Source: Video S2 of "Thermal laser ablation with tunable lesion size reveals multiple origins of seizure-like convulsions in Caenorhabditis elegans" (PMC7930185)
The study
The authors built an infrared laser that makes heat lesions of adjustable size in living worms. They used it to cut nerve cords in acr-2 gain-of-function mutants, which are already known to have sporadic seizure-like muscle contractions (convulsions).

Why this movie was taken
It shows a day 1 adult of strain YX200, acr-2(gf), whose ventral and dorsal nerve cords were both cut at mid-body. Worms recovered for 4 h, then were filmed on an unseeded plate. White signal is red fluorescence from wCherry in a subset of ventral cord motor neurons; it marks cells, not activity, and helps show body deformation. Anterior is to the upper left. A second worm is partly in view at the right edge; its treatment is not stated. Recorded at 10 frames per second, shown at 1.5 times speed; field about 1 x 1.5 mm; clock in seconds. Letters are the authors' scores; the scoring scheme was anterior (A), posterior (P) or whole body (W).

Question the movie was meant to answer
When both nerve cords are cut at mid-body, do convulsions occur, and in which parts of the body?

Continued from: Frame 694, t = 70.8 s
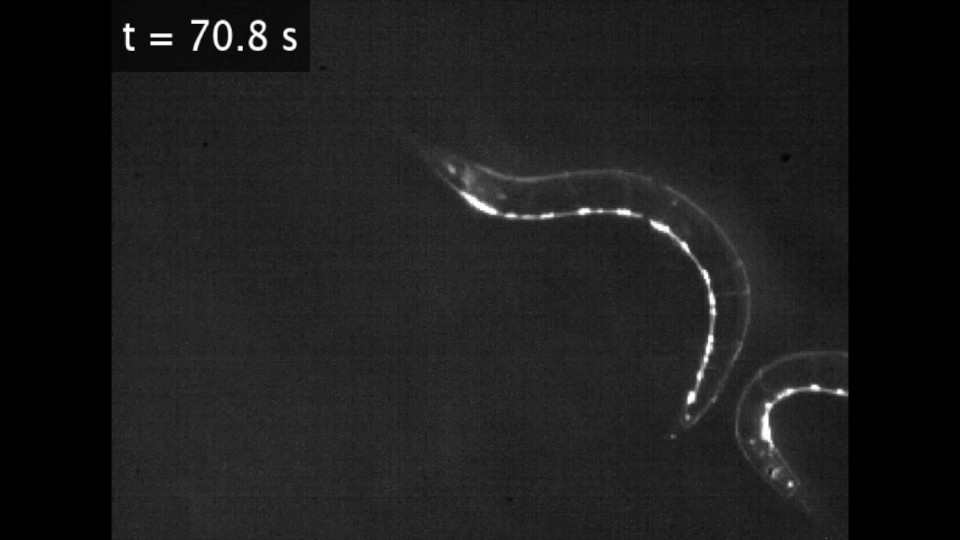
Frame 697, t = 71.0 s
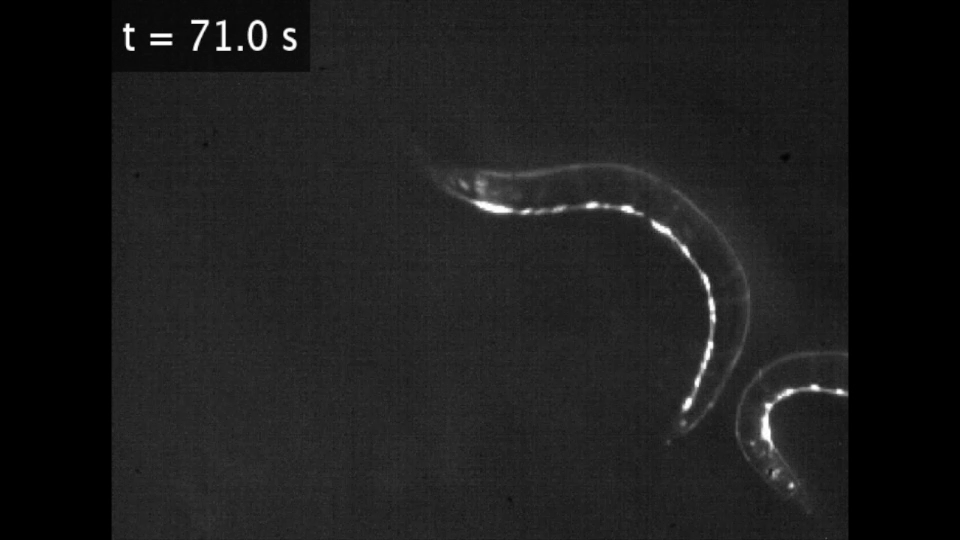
The anterior half goes into a rapid shortening, so what looked weak or just starting in my last note was probably the onset of an anterior convulsion, even though no A is scored yet. The contraction now spreads from the head and neck back along the cord: in only 0.2 s the head pulls back and the labelled neurons between the neck and the gap crowd by roughly 10%, after holding their spacing until just before. The neck bend flattens while its ventral neurons draw together and the dorsal outline, already short, changes little. In this instant ventral muscles are therefore outpulling dorsal ones, driven probably by acr-2(gf) motor neurons ahead of the lesion.

Cells beside the gap stay almost fixed, whereas neurons behind it spread by about 2% and the tail slides backward, mostly in the last 0.1 s, after head retraction is under way. That order suggests the anterior contraction raises internal pressure and helps stretch an already relaxing posterior. A reversal could also move the head and tail backward, but would not explain shortening ahead of a nearly stationary gap and lengthening behind it.

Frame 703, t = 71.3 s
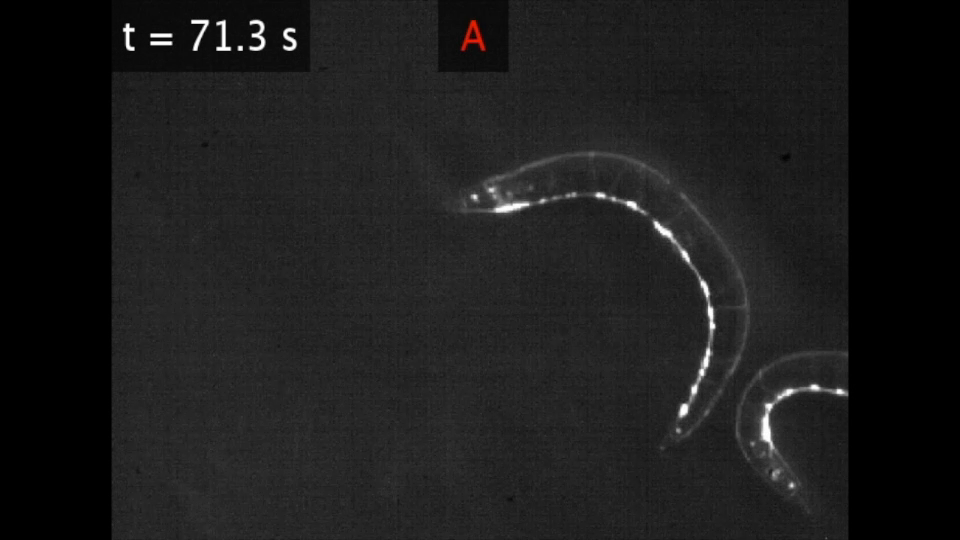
The anterior half completes its convulsion's shortening phase, and the authors score A from 71.1 s, supporting the onset inferred earlier. The head keeps pulling back, fastest in the first 0.1 s and then slowing, while labelled neurons between the neck and mid-body crowd by roughly another tenth. The shallow opposite bend of the neck disappears as the head swings ventrally, joining the neck to the broad ventral bend.

That swing shows ventral muscles still outpulling dorsal ones. The dorsal outline no longer shortens and even lengthens a little, so some ventral crowding here reflects bending, and the two-sided contraction that began the episode in the head and neck has turned into a mainly ventral one. Unequal bursts among motor neurons ahead of the lesion, or continuing head-circuit drive, could explain the imbalance.

Cells beside the gap barely move. Behind it, labelled neurons spread by about 2% and the tail slides backward, mostly by 71.2 s, then stops as head retraction slows. This fits passive stretching by the anterior contraction, with no posterior burst. The neighbouring worm stays still, so its movement is an unlikely trigger.

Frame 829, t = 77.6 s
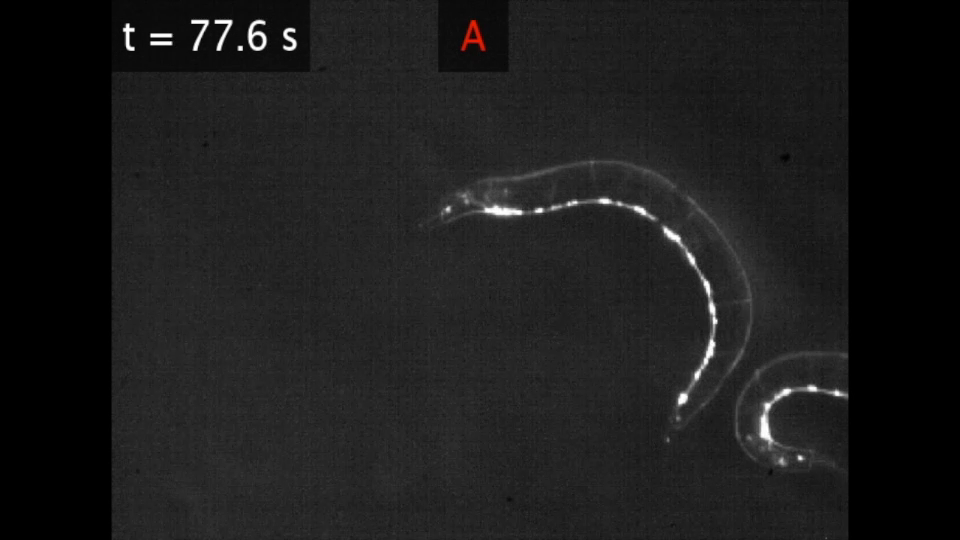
The anterior half ends its long convulsion, convulses once more, then relaxes as the posterior half shortens. From 71.5 to 75.5 s the head extends, fastest at first, and labelled neurons between neck and gap spread by roughly a tenth or slightly more, still well short of their earlier length. The posterior stays still meanwhile at full length, so fading excitation and elastic recoil ahead of the lesion can restore length without posterior contraction.

Under the next A, from 76.1 s, those neurons crowd by about 9% in 0.3 s and the head pulls back, a sharp burst but only about a third the size of the one near 71 s; half of it is undone by 76.9 s. From 77.2 s neurons behind the gap crowd by about a tenth and the tail moves forward, the first posterior burst for about 11 s. The dorsal cord behind the cut shortens too, suggesting dorsal and ventral co-contraction. As cells beside the gap slide tailward, the anterior lengthens further and regains its neck bend, so posterior traction and pressure probably help stretch it.

Only A is scored, so this apparent posterior convulsion may be just starting. The close succession could be chance, or residual coupling between the halves.

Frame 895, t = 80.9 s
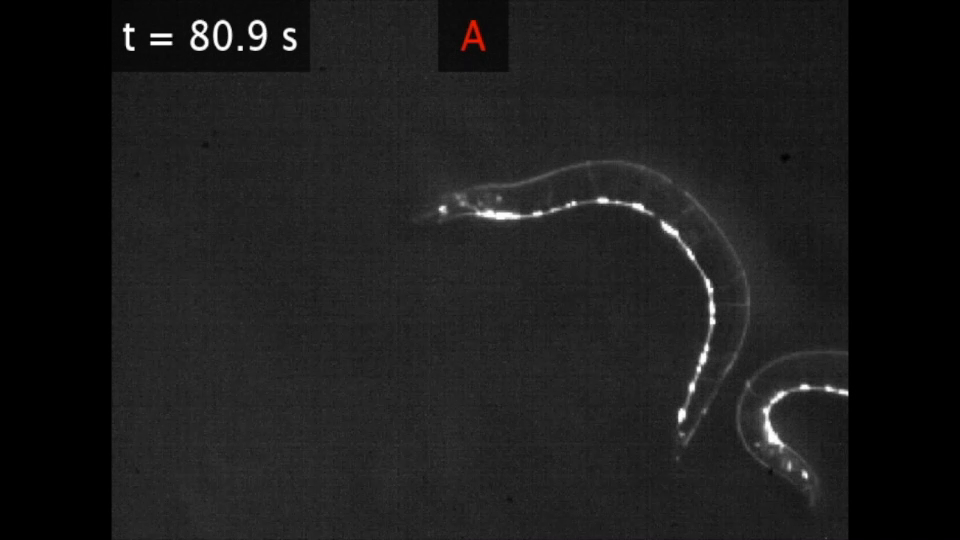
The two halves trade contractions again: a posterior convulsion peaks and fades, then a brief anterior one follows. The P score by 78.2 s confirms the posterior onset suspected earlier. Labelled neurons behind the gap are tightest at 77.8 s, about 12% crowded, and the tail then swings dorsally, so dorsal muscles probably outpull ventral ones late in the burst. Half of the shortening is gone by 78.4 s and nearly all of it by 79.5 s, faster than most earlier posterior relaxations.

A returns at 79.2 s exactly as the anterior starts to contract. In 0.3 s its labelled neurons crowd by about 14%, all along the anterior cord, as the head retracts and its nose bends ventrally. The dorsal side shortens less, so this is a short burst in anterior motor circuits with ventral muscles stronger. Half the length is back within about 0.6 s and almost all by 80.9 s, despite the continuing A and without posterior shortening.

The posterior had largely relengthened before the head retracted, so pressure from the anterior cannot have started its relaxation, but may have helped finish it. Three alternating contractions since about 76 s keep mechanical or residual neural coupling possible, although each half still contracts without the other shortening simultaneously.

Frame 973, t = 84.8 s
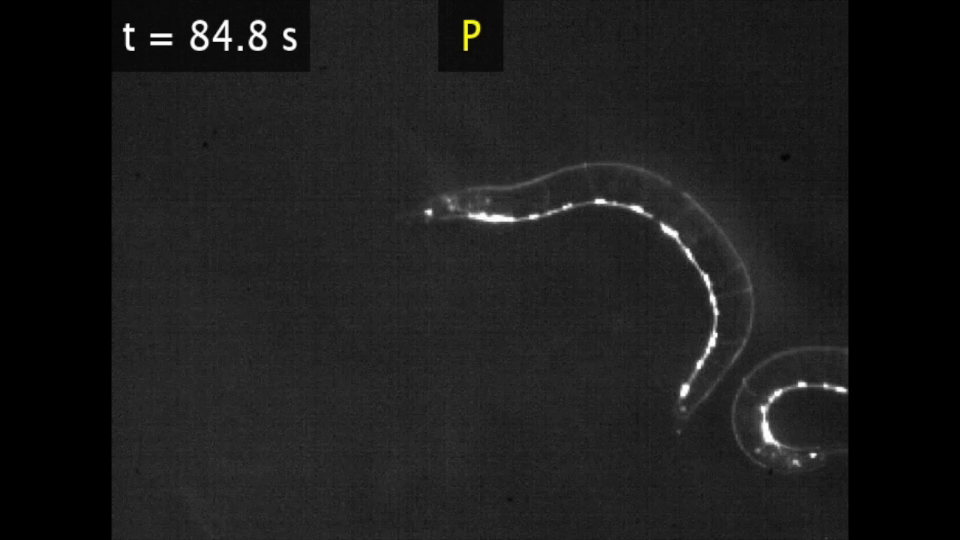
The posterior half convulses again, this time after a clear pause, while the anterior half stays relaxed. The A score is gone by 81.6 s, and the head extends gradually, mostly by 82.8 s, with the anterior lengthening by about 3%, so anterior muscles are finishing their relaxation.

Behind the gap, spacing stays unchanged until about 83.9 s, when the posterior has rested at full length for some three seconds. Labelled neurons then crowd by about 12%, nearly all within 0.3 s, as the tail pulls forward. The dorsal cord between the cut and the posterior commissure shortens by about 10%, so both sides are contracting; the tail tilts slightly ventrally, suggesting ventral muscles are stronger, unlike the dorsally biased burst near 78 s. Relative motor neuron recruitment behind the lesion may therefore vary.

With the anterior nearly still beforehand, mechanical pull or pressure is an unlikely trigger, which weakens that explanation for the recent alternation, though a delayed neural signal is not excluded. The neighbouring worm finishes its head curl by about 82.8 s without visible contact.

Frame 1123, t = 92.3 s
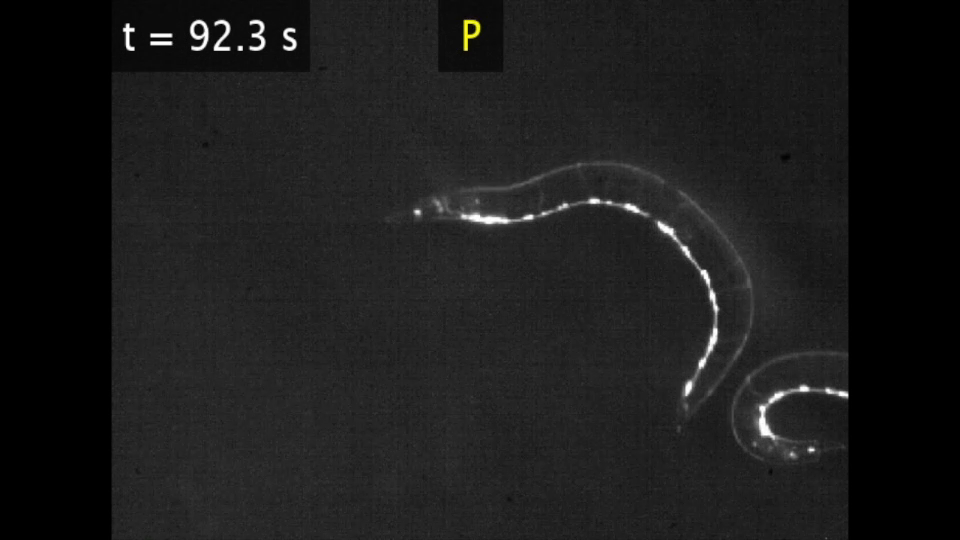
The posterior half finishes its convulsion, rests, and then convulses again, still with no shortening ahead of the lesion. The P score is gone by 86.0 s. The tail keeps easing backward until about 88.6 s as labelled neurons behind the gap spread by nearly a tenth, probably as excitation fades and elastic recoil restores length. It then stays still until at least 91.0 s. By 92.3 s those neurons have crowded by a similar amount, while the posterior commissure's dorsal end moves toward mid-body, again suggesting dorsal and ventral co-contraction.

Anterior neurons drift slightly forward as the posterior lengthens. Their spacing barely changes, and the head extends a little rather than retracting.

At least 7.5 s separates these posterior onsets, so the earlier rhythm of three to five seconds was not stable. Synaptic depletion or simply sporadic firing could explain the longer pause. The neighbour makes large head sweeps between 87 and 90 s without evoking a contraction, which weakens its movement as the usual trigger.

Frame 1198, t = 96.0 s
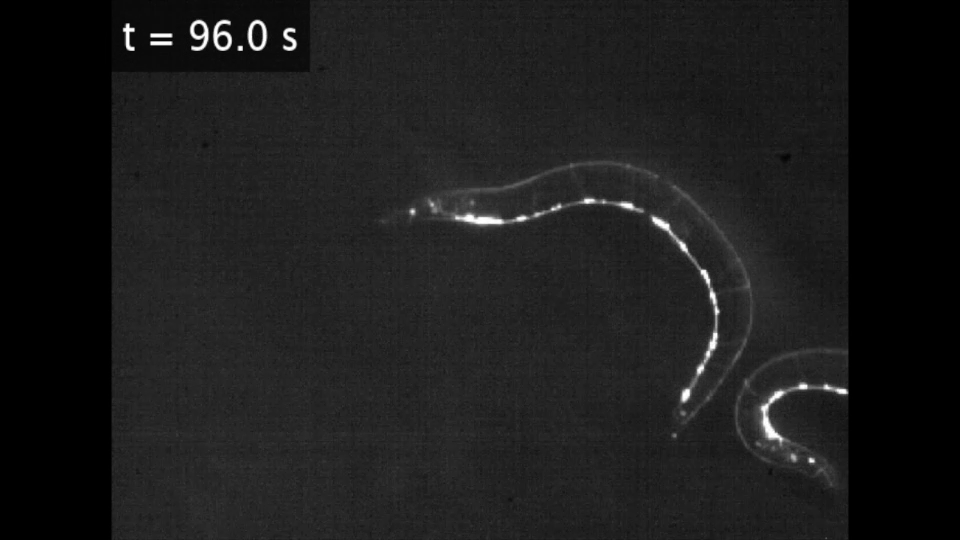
The posterior half first tightens a little more, then relaxes, ending another convulsion without a matching contraction ahead of the lesion. The tail keeps pulling forward until about 92.9 s, so the burst was still building in my last note. It then eases backward, fastest before 94.2 s, when the P score has gone, and slowly afterward. Labelled neurons behind the gap spread by roughly a tenth from their tightest spacing, again fitting fading excitation followed by slower elastic recoil.

The posterior lengthens both ways from a nearly stationary stretch of cord: neurons nearer the tail move backward, those beside the gap move forward. The whole anterior cord drifts forward with little change in spacing and its bends persist, so it is probably being pushed rather than crawling. The halves thus remain mechanically joined, yet this stretch and push evoke no visible anterior convulsion.

The neighbour's head uncurls only around 95.4 s, too late to have started the relaxation.

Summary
Cholinergic motor neurons excite body-wall muscle, and GABAergic ones relax the opposing side. acr-2(gf) tips this balance toward excitation, so dorsal and ventral muscles contract together and shorten the body. In this worm both cords are visibly interrupted at mid-body, and the halves on either side shortened largely separately. The anterior was recovering from a contraction at 36.2 s, then contracted from 43.8 s, about 69.5 s (deepest at 71.5 s), 76.1 s and 79.2 s. The posterior contracted eleven times, from 38.7, 42.9, 46.6, 50.6, 53.6, 57.0, 61.5, 65.8, 77.2, 84.0 and 92.1 s, each matching a P score.

Posterior bursts crowded the labelled neurons by 5–13%, usually within half a second, and relaxed over one to several seconds, probably reflecting fading excitation, calcium clearance and elastic recoil. In most of them the dorsal cord behind the cut shortened as well, which supports co-contraction. Anterior bursts were larger, 9–25% along the ventral cord, but biased ventrally. Roughly the first 75 µm of ventral cord behind the lesion hardly shortened. The head kept bending, but no locomotor wave crossed mid-body and the broad ventral bend persisted.

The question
Yes: convulsions occurred in both anterior and posterior halves, at different times. I saw only A and P scores, and no whole-body contraction. Anterior events are clearest at 43.8–44.2, 71.0–71.3 and 79.2–79.5 s. Posterior events with little or no anterior shortening are clearest at 46.6–47.0, 61.5–61.8, 84.0–84.3 and 92.1–92.6 s. By contrast, the companion movie of an uncut acr-2(gf) worm carries only whole-body scores, six in 36 s, with the body shortening by about a tenth.

The movie answers clearly for this worm that each half can convulse alone. It only partly shows that the circuits are independent: wCherry does not report activity, a visible break does not rule out spared fibres, and each condition is one animal for a minute or less.

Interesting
First, the posterior convulsed about eleven times a minute, close to the uncut worm's whole-body rate, whereas the anterior managed four or five. The cut may have silenced the front more than it released the back, or posterior circuits may normally set the pace. The count is clear here, the cause uncertain. Compare mock-cut and single-cord-cut worms, with calcium imaging of motor neurons.

Second, the halves stayed mechanically joined. The posterior lengthened quickly while the anterior contracted near 44 and 71 s, and the anterior usually stretched a few percent during posterior bursts, as a fluid-filled body of constant volume should. Contractions also alternated near 43–44 and 76–80 s, and the posterior was silent for about 11 s around the long anterior episode. That could be stretch feedback, spared fibres or chance. My confidence in neural coupling is low, because many posterior bursts had no anterior partner. Evoke contraction optogenetically in one half while imaging calcium in the other.

Third, the broad ventral bend persisted all minute. A continuous cord is not strictly needed for waves: in other work, worms with both cords cut were mostly inactive hours later, yet when mechanically stimulated most made robust undulations behind the cut [PMC5780042]. Here convulsions continued in a worm that was not crawling, so the overexcited burst seems to need less than the locomotor rhythm does. I am confident of the posture, not its cause; inactivity after surgery, acr-2(gf) or heat damage could all contribute. Stimulate cut wild-type and cut mutant worms and compare.

